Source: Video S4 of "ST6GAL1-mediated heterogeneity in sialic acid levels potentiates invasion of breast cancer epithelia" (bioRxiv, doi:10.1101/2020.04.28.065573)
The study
The authors sort the human triple-negative breast cancer line MDA-MB-231 by its surface level of α2,6-linked sialic acid, using a fluorescent lectin, and compare the sorted cells' adhesion and behaviour in extracellular matrix, in culture and in computer simulations.

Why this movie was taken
It tests the role of ST6GAL1, an enzyme that adds α2,6-linked sialic acid. Cells sorted for high α2,6-sialic acid carry a lentiviral shRNA against ST6GAL1; a separate movie shows scrambled-shRNA control cells. A multicellular cluster, formed for 48 h in medium with 4% reconstituted basement membrane so that it is coated with laminin-rich matrix, is embedded in fibrillar rat-tail type 1 collagen. Single brightfield view, no fluorescent marker. The methods state one image every 10 min for 24 h; total magnification 200X. No clock or scale bar is visible in the first and last frames. The paper does not explain the darker square at upper left.

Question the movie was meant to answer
How do the cluster and its individual cells behave in the surrounding collagen over about a day when ST6GAL1 is knocked down?

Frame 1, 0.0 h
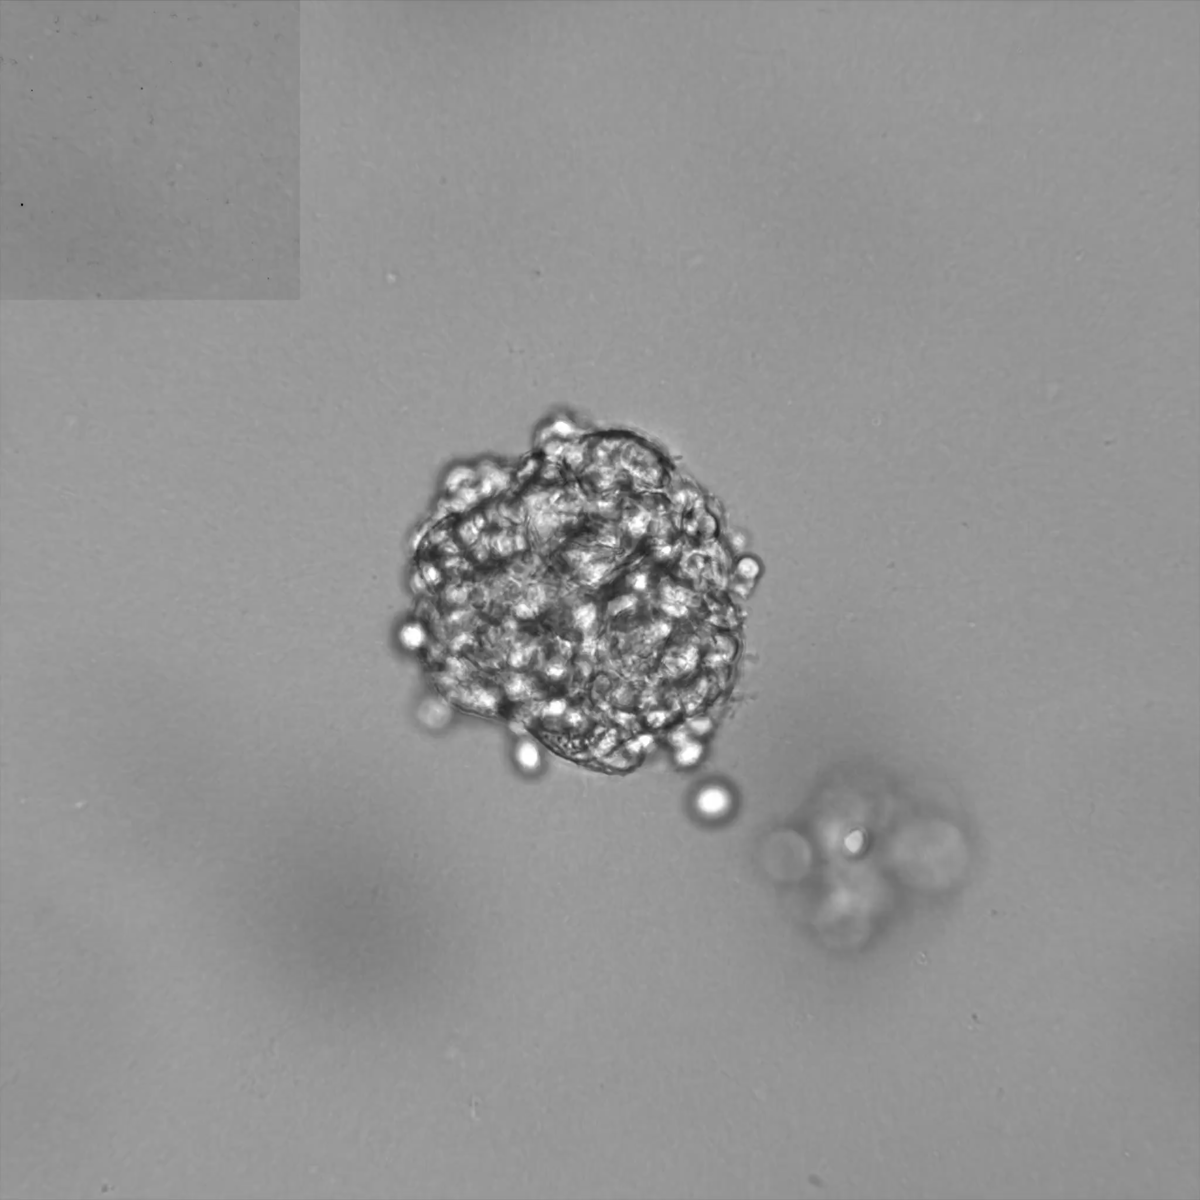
The system is a clump of MDA-MB-231 cells meeting two matrices in turn: the laminin-rich coat laid on during clustering, then fibrillar collagen 1. These mesenchymal-like cells have little E-cadherin, so the clump is probably held together largely by integrin-matrix contacts and weaker cell-cell adhesion. To invade, a cell must get through or around the coat, grip collagen through integrins, pull with actomyosin, and squeeze between fibres or cut them with proteases. ST6GAL1 caps N-glycans, including those on β1 integrin, with α2,6-sialic acid, and in other work this changes integrin binding and signalling. The knockdown asks whether cells sorted for high sialylation change how they adhere and leave once that cap is reduced. Brightfield cannot show the sialic acid or the coat, so any effect must be judged against the scrambled control.

At the start, the cluster is compact and nearly round, and stretches of its edge are smooth where surface cells lie flat against their neighbours. Several rounded cells sit loosely on the rim and one lies just outside it; they may be poorly attached or dying, and are not evidence of invasion. A few fine spikes on one flank could be early protrusions or matrix strands. No elongated cell has entered the collagen.

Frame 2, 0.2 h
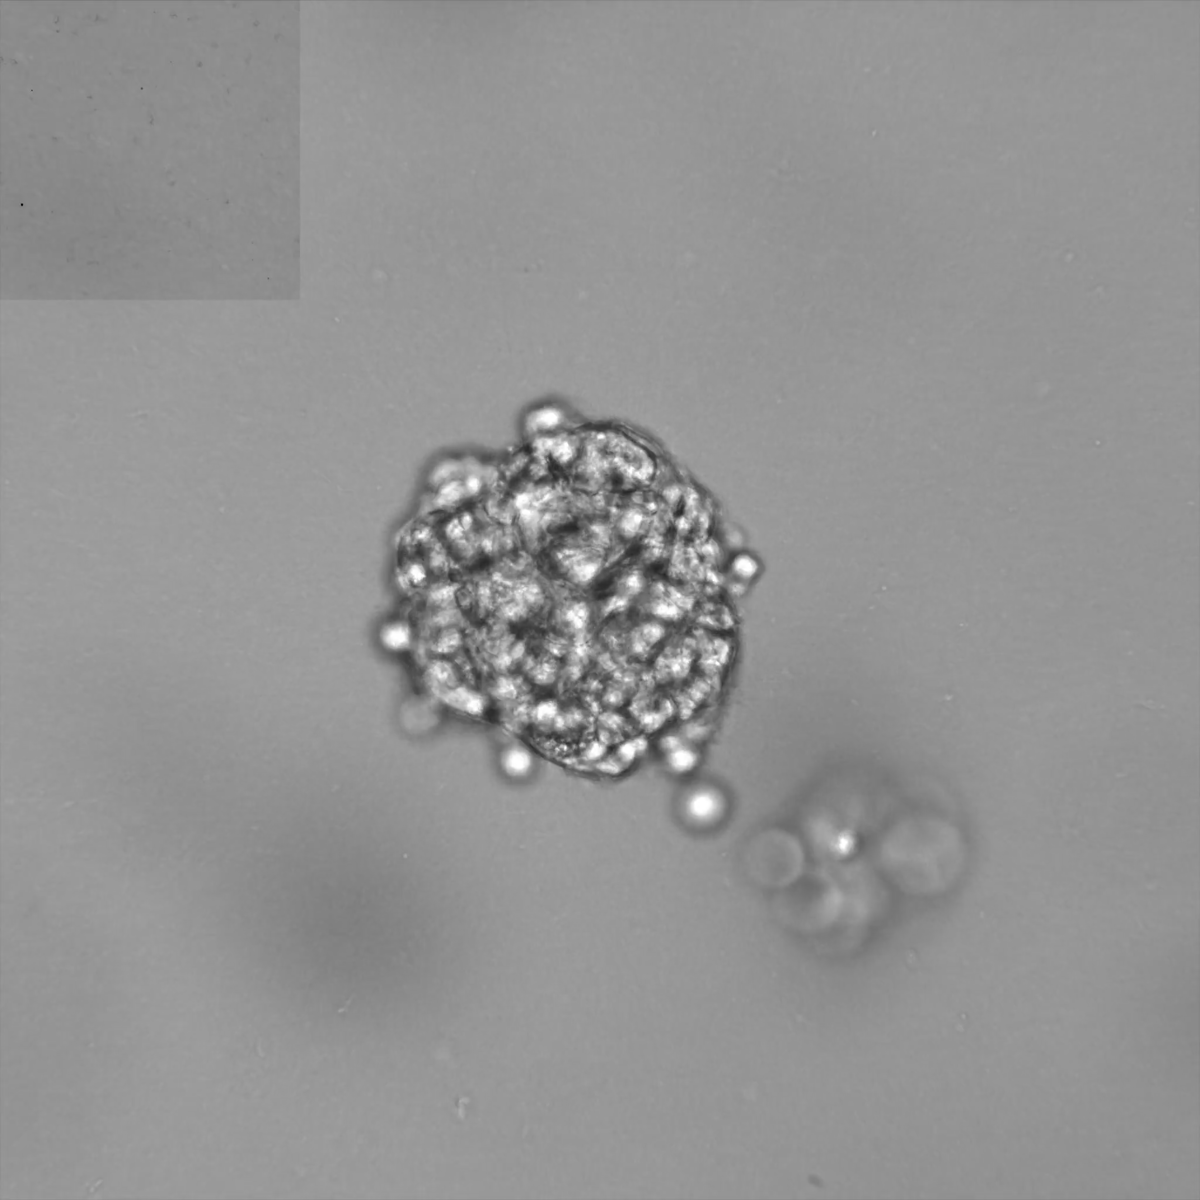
The cluster is still holding together, with no cell entering the collagen in these first ten minutes. That fits the steps a cell needs before it can leave: it must engage fibres through integrins, build adhesions that bear load and polarise its actomyosin, which in 3D collagen commonly takes longer than this. The rounded rim cells keep nearly the same places around the cluster, and the lone cell outside is still round, so none shows the spreading or elongation that would signal a grip on the matrix.

The cluster shifts together with the neighbouring clump and the specks in the gel, so this is drift, not migration. Its outline looks very slightly broader, but the focal plane also changed, so I would not yet call it spreading. The fine spikes on the flank are now fainter, leaving only a fuzzy fringe, which could be refocusing or retraction; they remain weak evidence of protrusion. Nothing here yet bears on the ST6GAL1 knockdown.

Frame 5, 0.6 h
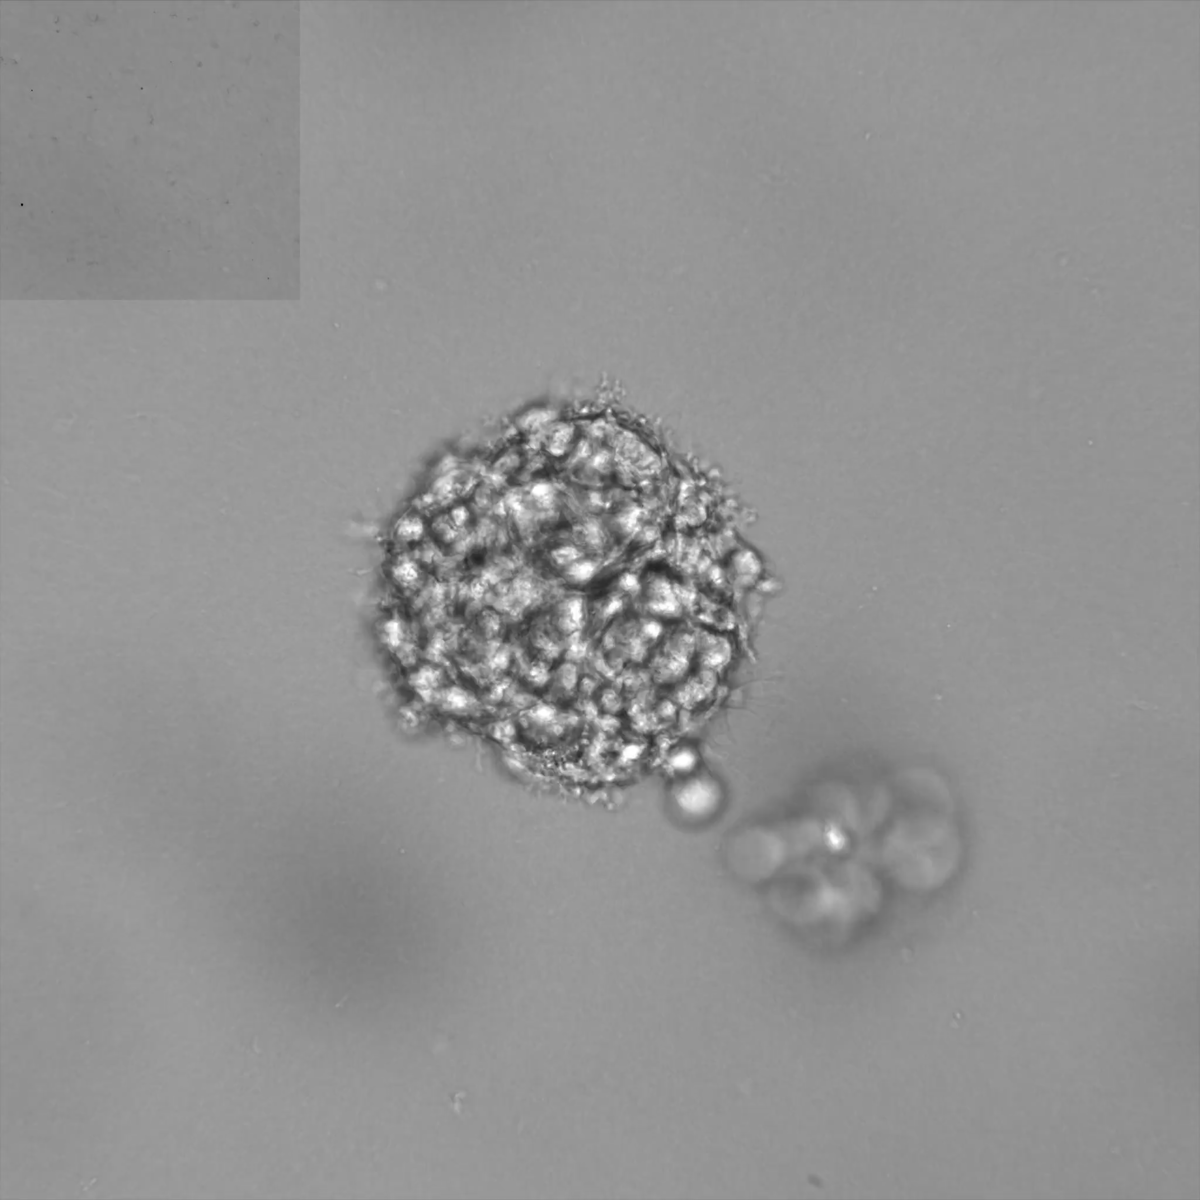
The cluster's surface cells are now engaging the collagen. Within about half an hour the smooth rim breaks into short, ragged protrusions, first along one side and then around most of the edge, while the outline widens slightly. These are probably actin-driven extensions probing fibres through integrins. Several rounded rim cells flatten and merge into the edge, so my suggestion that they might be dying now looks unlikely for those cells. The pair nearest the neighbouring clump stays round.

The cluster also seems to be pulling. Once shared drift is removed, specks on different sides of it shift inward by a small fraction of a cell diameter. Specks far from it move inward too, but only about half as much as near ones. Uniform drift cannot give a convergent pattern that fades with distance; actomyosin traction carried through the fibre network could, although shrinkage or settling of the fresh gel may contribute. The fine, straight strands on one flank may be filopodia or fibres drawn taut.

No cell body has left, so this is attachment and probing before invasion. Whether the knockdown changes its timing requires the scrambled control.

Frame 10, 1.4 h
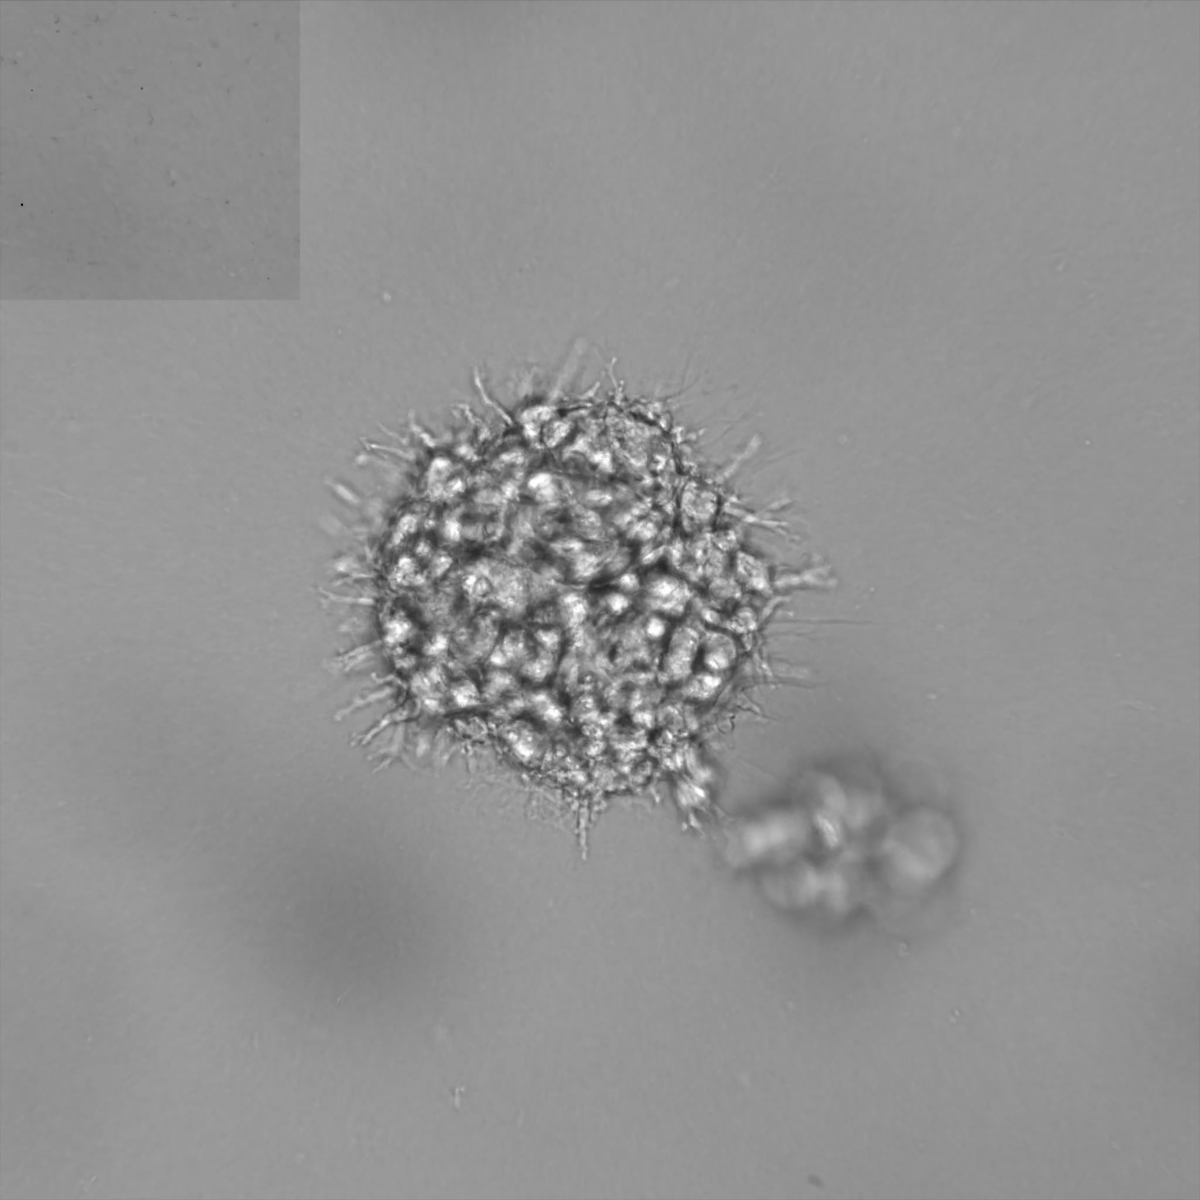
The surface cells have moved from short probing to sustained, polarised protrusion into the collagen. Over about 50 minutes the ragged fringe grows into radial arms around nearly the whole rim, many roughly a cell diameter long and some forked at the tip. Actin polymerisation probably drives them, with integrin adhesions to fibres stabilising those that persist and lengthen. If the laminin-rich coat is intact, these arms must already cross it, though the coat cannot be seen.

The outer round cell beside the neighbouring clump stays round until about 1.0 h, then within ten minutes or so loses its sphere and sends out spikes, so it was alive and late to spread, not dying. The neighbouring clump's near cell also elongates toward the cluster.

Nearby specks again creep slightly inward, supporting traction, and the fine straight lines beyond some arms may be tensed fibres or filopodia. The cluster's body barely widens and no cell has left. Knockdown cells can therefore engage collagen; whether they do so unusually fast remains unknown.

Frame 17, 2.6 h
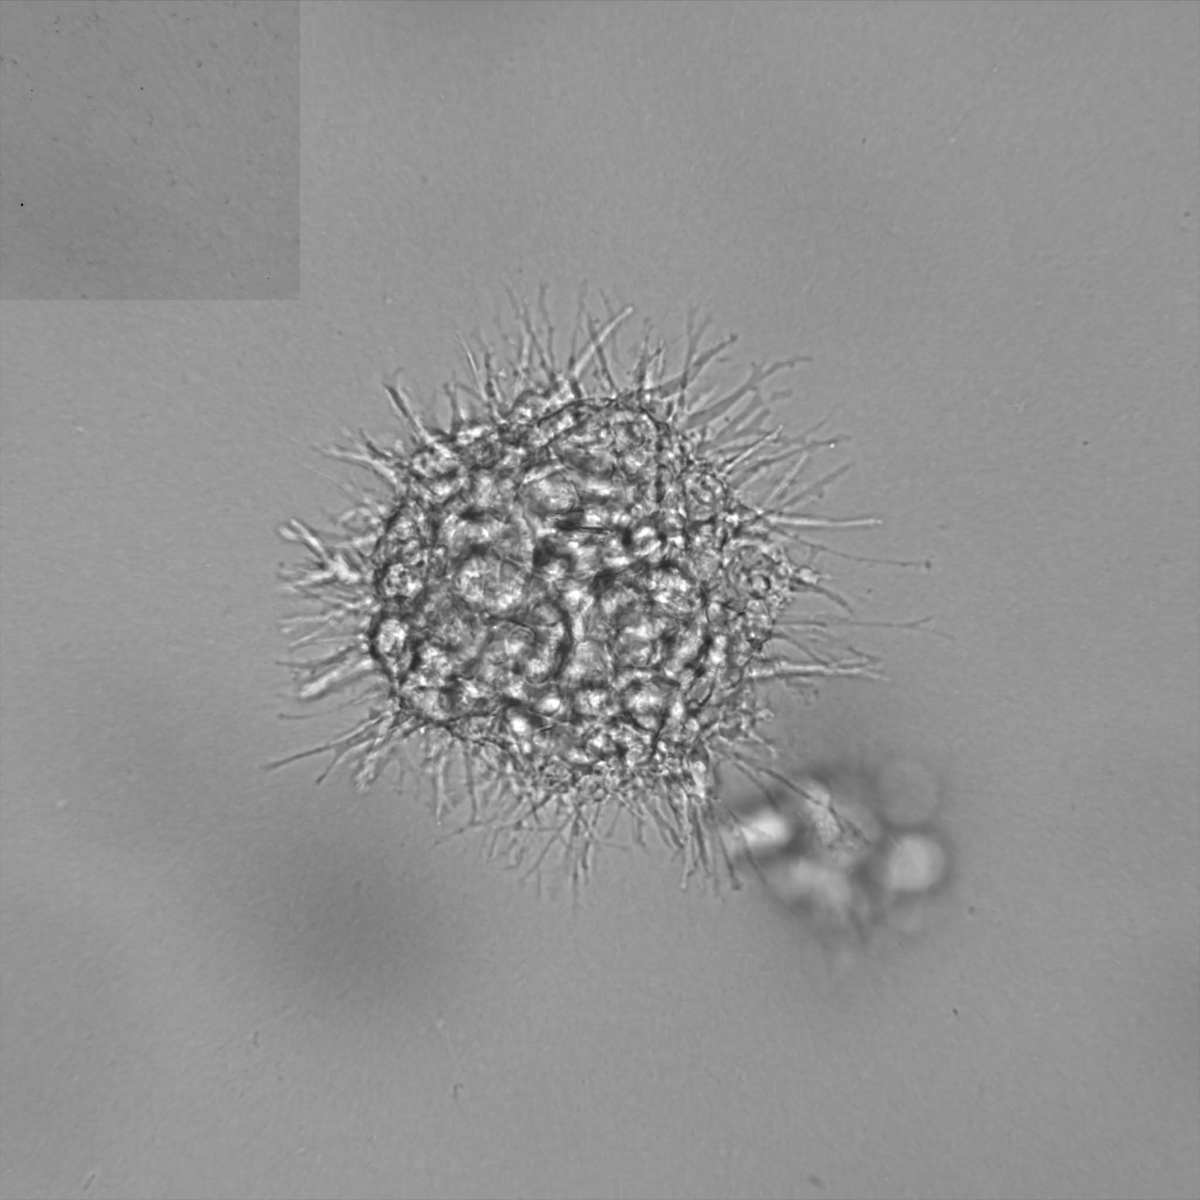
The surface cells keep extending their leading protrusions into the collagen while their bodies stay in the cluster. Arms on the flank above the neighbouring clump lengthen steadily until 2.4 h, some by about a cell diameter in an hour, and many are now thin and branched. Lengthening without retraction of most arms suggests actin-driven extension backed by integrin grips on fibres.

The sudden dense fringe at 2.6 h, especially along the side that had shown one prominent spike, coincides with a focus shift, so much of it was probably present but blurred. My earlier picture of the rim therefore likely underestimated the arms. Some of the fine lines now show forked tips, favouring thin cell extensions over tensed fibres.

The body barely widens and no cell has left. Moving a cell body outward also requires release from neighbours and passage of the nucleus through the fibres, either of which may be limiting. Knockdown cells clearly can polarise outward; the control must show whether that differs.

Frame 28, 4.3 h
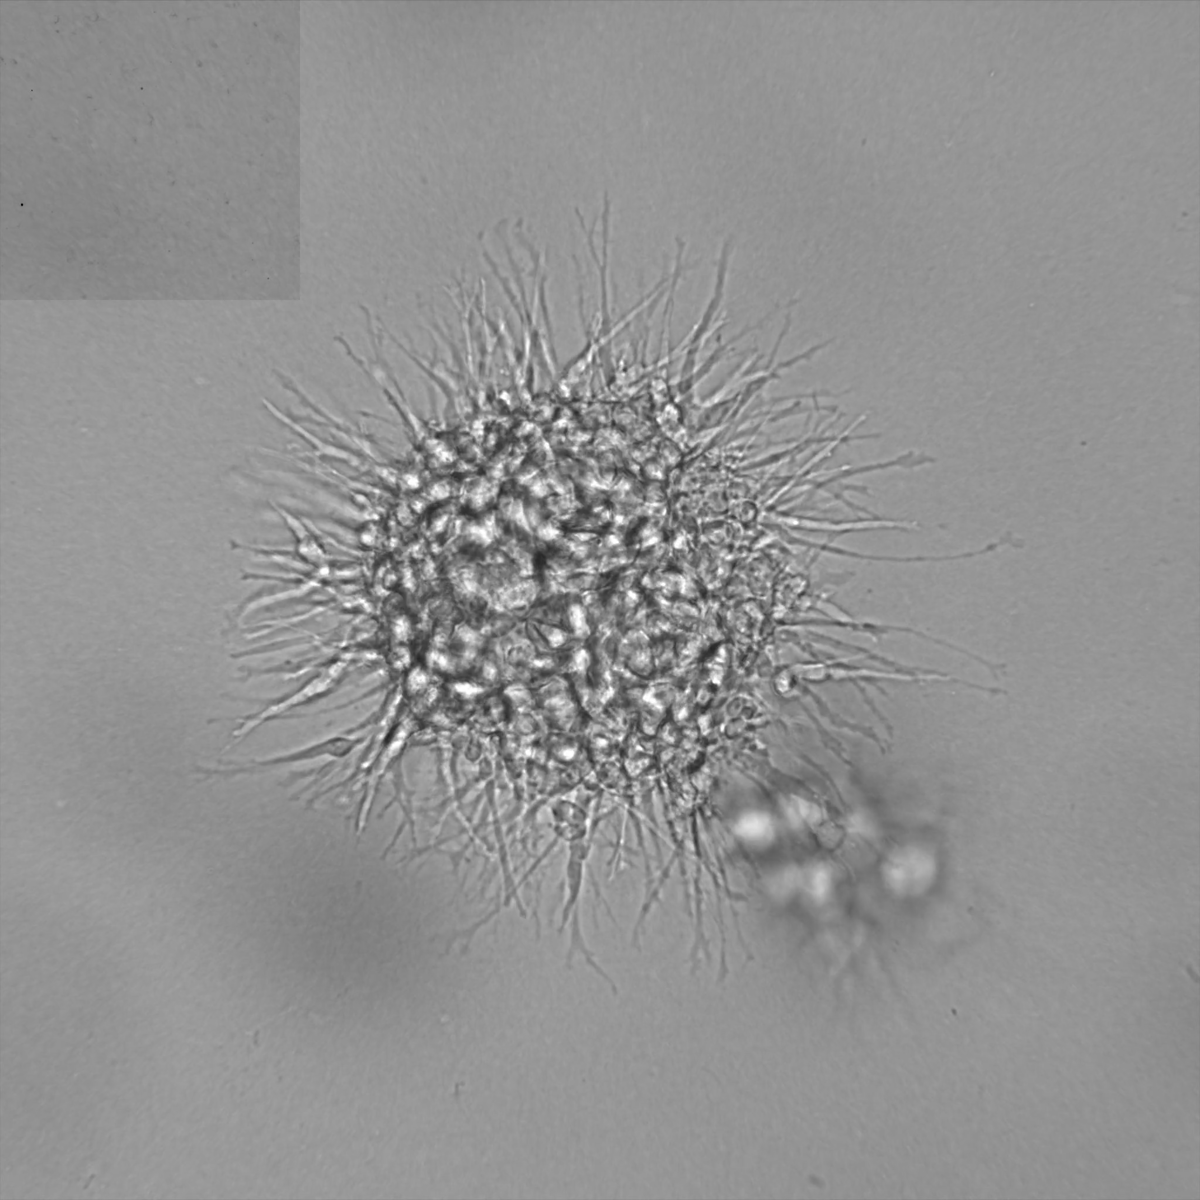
The surface cells are beginning to move from reaching into the collagen to bringing their bodies along. Arms lengthen steadily around nearly the whole rim, by roughly one to two cell diameters, and stay mostly straight and radial, as expected if actin extension is held by lasting integrin grips. On the flank away from the neighbouring clump, several arms now carry spindle-shaped swellings outside the rim; these are probably cell bodies, perhaps with their nuclei, being drawn forward by actomyosin. A rounded body also bulges at the base of a thick, forked arm on the side nearer the clump. All seem still joined to the cluster, so this is the start of exit, not dispersal.

The main mass widens only slightly and its internal cell pattern shifts, which suggests neighbours rearranging, though focus may contribute. The clump's cells now extend arms too. Knockdown therefore does not prevent early invasion; whether it slows or speeds it needs the control.

